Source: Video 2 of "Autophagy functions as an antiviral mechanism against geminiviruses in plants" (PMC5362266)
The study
The authors ask whether autophagy, the process by which cells recycle their own components, has a role when plants are infected by Cotton leaf curl Multan virus. They focus on βC1, a virulence protein encoded by the virus's betasatellite, and on the plant autophagy protein ATG8, working in Nicotiana benthamiana leaves.

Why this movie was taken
It is part of the work on where βC1 and NbATG8f are found in living cells. YFP-βC1 (wild-type sequence) and CFP-NbATG8f were transiently expressed together in leaves, and mesophyll cells were imaged by confocal laser scanning microscopy 60 h after agroinfiltration. Cyan is CFP-NbATG8f, used by the authors as an autophagosome marker; yellow is YFP-βC1; red is chlorophyll. There are four panels of the same field: cyan (top left), yellow (top right), red (bottom left) and what appears to be the merge (bottom right). Scale bar 10 µm. The file has five frames; the time between them is not given.

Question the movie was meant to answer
Where in the cells are the cyan and yellow signals, how do their positions compare, and do they change from frame to frame?

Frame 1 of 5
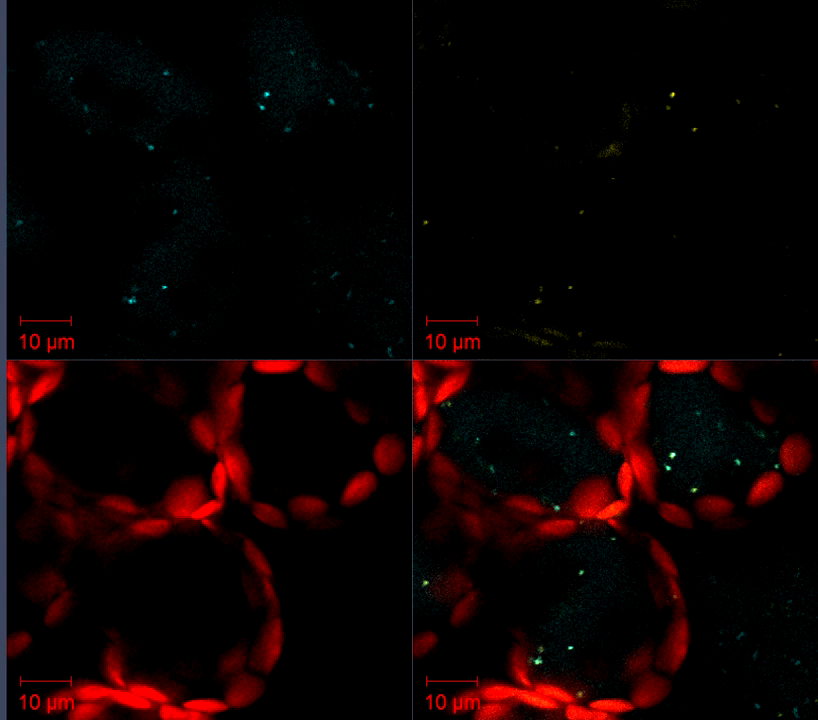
These mesophyll cells are each mostly central vacuole, with the cytoplasm pressed into a thin layer where chloroplasts, shown by chlorophyll, line the cell edge; the lower-right cell shows no chloroplasts in this plane. In autophagy, ATG8 is attached to a lipid on the growing phagophore membrane, helps the membrane expand and binds receptors that select cargo; the vacuole then degrades the contents. βC1 counters host defences, including RNA silencing, so the experiment asks whether this viral protein enters the host's recycling route.

CFP-NbATG8f is now in two pools: scattered puncta of about a micrometre or less, consistent with autophagosomes, and a faint diffuse signal inside the chloroplast ring. That haze could be unlipidated cytosolic protein in cytoplasm cut at a glancing angle, or CFP released into the vacuole; one frame cannot decide.

YFP-βC1 is mainly punctate, and about ten of its dozen clear spots coincide with NbATG8f puncta, including the bright pair in the upper-right cell. The reverse is not true: roughly half of the NbATG8f puncta, including all those in the lower-right cell, carry no clear βC1. This and the varying brightness ratio argue against simple CFP bleed-through. The hazy yellow patches overlie bright chloroplasts and are probably autofluorescence. βC1 is thus concentrated at many NbATG8f-positive structures, but overlap alone does not show binding or degradation.

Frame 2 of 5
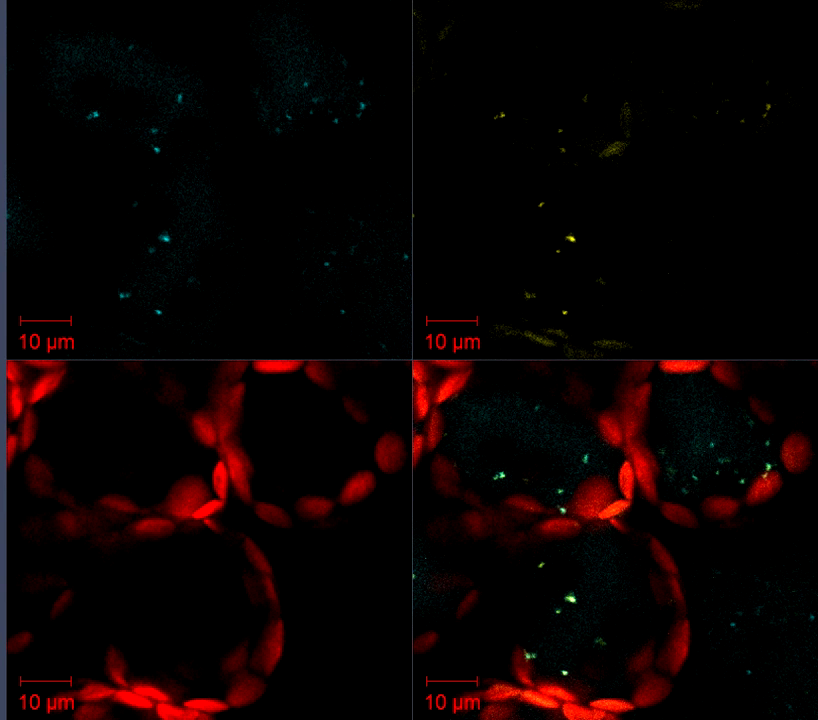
The NbATG8f structures are mobile, and βC1 is still found with them after they rearrange. The bright pair in the upper-right cell is gone from its old position and several puncta now lie near that cell's chloroplast-lined edge; a bright double-labelled pair has appeared in the upper-left cell and a strong double-labelled spot in the middle of the lower cell. Most chloroplasts stay put, so tissue drift cannot explain this. Streaming along actin probably carries the puncta, though slight refocusing, formation or loss could contribute, and the unknown interval prevents matching individual spots.

Repeated overlap at new positions makes chance coincidence less likely and suggests that βC1 shares these structures. The ratio still varies: one lower-cell spot is rich in βC1 but weak in NbATG8f, while puncta in the lower-right cell show NbATG8f without detectable βC1.

The hazy yellow patches stay fixed on chloroplasts but nearly double in brightness as chlorophyll fluorescence falls by about a sixth over the field. They are therefore probably autofluorescence that grows as the laser damages the pigments, not βC1 arriving. The NbATG8f haze keeps its patchy outline, but that does not settle its origin: some dark gaps coincide with out-of-focus chloroplasts, which could displace cytoplasm or shade a vacuole filled with CFP.

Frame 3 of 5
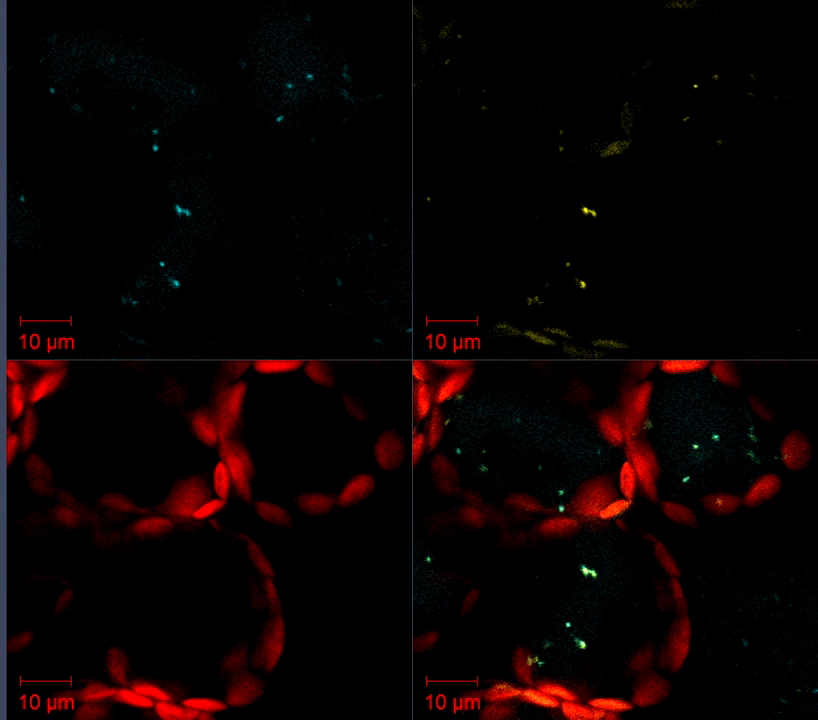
Two behaviours now separate among the NbATG8f structures: some travel while others are held in place. The pair at the bottom of the upper-left cell, beside the chloroplasts, has hardly moved, and its lower member lies within about 1 µm of a spot seen in frame 1; it is perhaps tethered or out of the main streaming path, while that cell's other bright puncta have gone. In the lower cell a bright doublet lies about 6 µm from where the strong spot was and has the same βC1-to-NbATG8f ratio, so it may be that structure, opened out or joined by another. Some puncta along the upper-right cell's edge look smeared, as expected if they moved while being scanned.

βC1 follows both classes. It matches the doublet's shape as well as its position, and it marks the three new interior puncta in the upper-right cell, so shared or tightly attached structures fit better than chance crossings. Its share still varies, and one βC1 spot over a chloroplast shows little NbATG8f.

These interior puncta may ride in thin cytoplasm around or across the vacuole, or be autophagic bodies drifting inside it. With no tonoplast marker the frames cannot separate the two, though YFP's strong quenching at acid pH (PMC6508812) makes bright βC1 spots in an acidic vacuole harder to expect. The frames show no punctum being delivered or degraded.

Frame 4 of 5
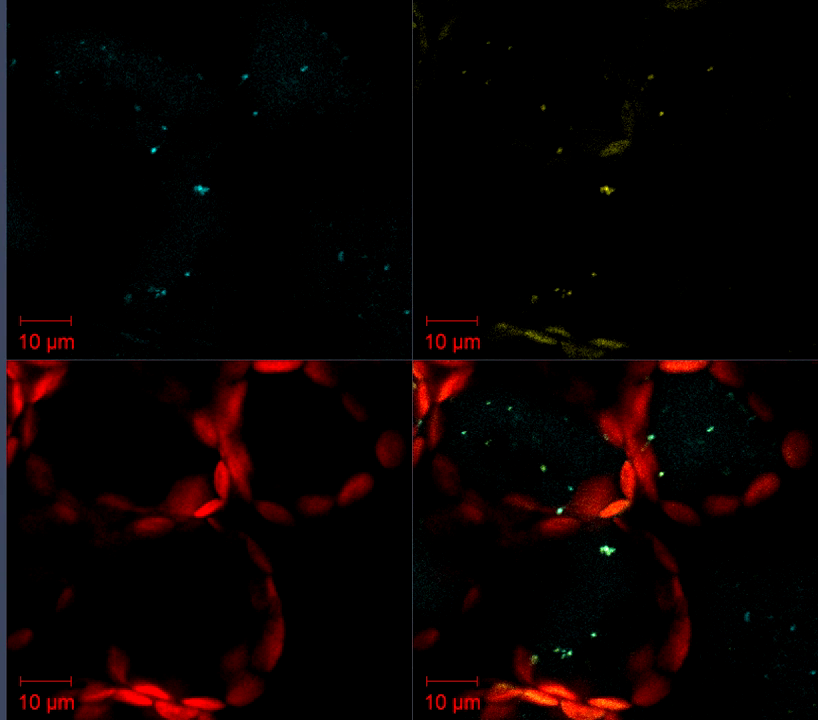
The NbATG8f structures keep redistributing, and βC1 still accompanies most of them. The lower cell's doublet has been replaced about 5.5 µm away by a compact, lobed cluster carrying both proteins. Its total NbATG8f signal and area are unchanged, which favours one structure that moved as a unit and folded up, with no sign that more autophagosomes were added; fusion is not resolved. Its βC1 signal has dropped by about a fifth. In the upper-right cell, two double-labelled puncta now lie against the chloroplast-lined edge and one remains inside, consistent with cytoplasmic streaming.

The "held" pair needs refining: only its lower member has stayed, while the upper spot has shifted or been replaced and now shows little βC1. A double-labelled patch beside a chloroplast in the lower cell has also stayed put, though one of its parts has gone.

The lower-right cell's NbATG8f puncta again lack visible βC1. That cell still shows no chloroplasts, so it may be of another type or cut away from its chloroplast layer; it probably expresses little βC1, since transient expression varies between cells. Its NbATG8f-only puncta show that NbATG8f can form puncta without detectable βC1, and further argue against bleed-through.

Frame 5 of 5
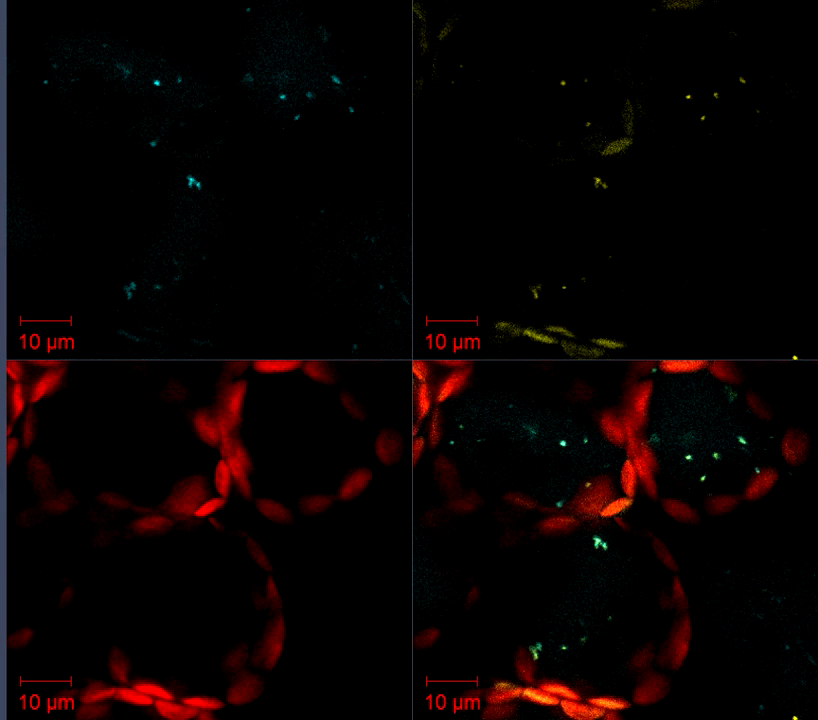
The NbATG8f structures are still being redistributed, and βC1 keeps company with many of them. In the upper-right cell the two puncta at the edge have gone, and four double-labelled puncta now lie in the interior; a new bright double-labelled spot has appeared in the upper-left cell, again consistent with streaming. The lower cell's cluster has shifted only about 2 µm and opened into a branched form with the same total NbATG8f signal. This favours several attached structures moving together over one rigid body, and gives no sign of completed fusion. βC1 still follows its lobes but has faded by nearly a third since frame 4 and by over two-fifths since frame 3. Other double-labelled puncta show no such fall, so general bleaching does not explain it easily; loss of βC1, acid quenching of YFP or a focus difference could. The patch beside the chloroplast now looks larger, perhaps because nearby puncta joined it or it turned into focus.

The upper-left cell's "held" spot is now dimmer, displaced by about 1 µm and without clear βC1, so it was not firmly anchored or has been replaced. A βC1 spot over a chloroplast there shows little NbATG8f. A bright βC1-only spot at the lower-right border, where a weaker one lay in frame 1, qualifies my low-expression guess, if it belongs to that cell.

Chloroplast haze in the yellow channel is now almost five times its frame 1 level and chlorophyll is down by over a third, a sign of mounting light damage. Across five frames, βC1 repeatedly but incompletely shares mobile NbATG8f structures; binding, cargo capture and degradation remain untested here.

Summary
In plant autophagy, lipid-bound ATG8 marks growing and completed autophagosomes, which deliver cargo to the vacuole. At 60 h after agroinfiltration, these leaf cells held NbATG8f both in puncta and as a faint haze, while detectable βC1 was mainly punctate. Because the frame interval is unknown, I can give only order, not speeds. In frame 1 most clear βC1 spots coincided with NbATG8f. Between frames 1 and 2 the puncta rearranged while most chloroplasts stayed put, and they kept redistributing through frame 5, probably by cytoplasmic streaming. In the lower cell a double-labelled doublet in frame 3 was followed by a lobed cluster in frame 4 and a branched one in frame 5. Their total NbATG8f was the same, so this was probably one group of attached structures, but its βC1 signal fell by over two-fifths. Double-labelled material stayed beside a chloroplast in that cell throughout. The seemingly held spot in the upper-left cell dimmed and lost clear βC1 by frame 5. Meanwhile chlorophyll fluorescence fell by over a third and yellow chloroplast autofluorescence rose almost fivefold, probably from light damage. No frame shows completed fusion, vacuolar delivery or degradation.

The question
NbATG8f lies in scattered puncta plus a weak haze inside the chloroplast ring. βC1 lies mainly in puncta, and about nine in ten of those away from chloroplasts overlap NbATG8f, most convincingly where shapes match: the doublet in frame 3 and the cluster in frames 4 and 5. The overlap is one-sided: only about half to two-thirds of NbATG8f puncta carry clear βC1, the lower-right cell has puncta with NbATG8f alone in all five frames, and a few βC1 spots show little NbATG8f. Positions change in every frame, yet overlap persists. The movie answers location and repositioning clearly, but individual tracking only partly, and it does not test binding, cargo capture or degradation. Hazy yellow on chloroplasts is probably autofluorescence and its rise should not be read as βC1 moving there.

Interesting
First, double-labelled material sits beside one chloroplast in the lower cell in all five frames, while its shape and brightness change: its brightest NbATG8f point weakens about threefold by frame 4, then it enlarges in frame 5. It could be a site where autophagosomes form or are tethered. That the site stays occupied is fairly certain, that it is one object is not, and its function is a guess; faster z-stacks with an early phagophore marker such as ATG5 and an ER marker would test it.

Second, the lower cell's cluster changes shape with constant NbATG8f while its βC1 fades, although other double-labelled puncta do not fade. It may be several attached autophagosomes, or an aggregate driven by overexpression; extra ATG8 alone promotes autophagosome formation in Arabidopsis and rice (PMC7301642). The fading could mean βC1 loss, acid quenching of YFP or a focus change. Confidence is moderate that the parts travel together, low on cause; correlative electron microscopy, lower expression and an acid-resistant tag on βC1 would help.

Third, NbATG8f has a haze but βC1 shows no comparable diffuse signal, and the ratio differs between puncta. βC1 may be concentrated at selected structures, but its diffuse pool may be too dim, since the yellow background is cut to zero, or quenched, since EYFP is half-quenched at pH 6.9 (PMC6508812). The companion movie, where split YFP reports βC1 and NbATG8f together, does show a haze as well as puncta. The authors' title for it places that signal in vacuoles, which neither movie can confirm without a tonoplast marker. The ratio variation is fairly certain, the meaning uncertain; single-label controls, an NbATG8f-binding mutant of βC1 and non-lipidatable NbATG8f would test recruitment.

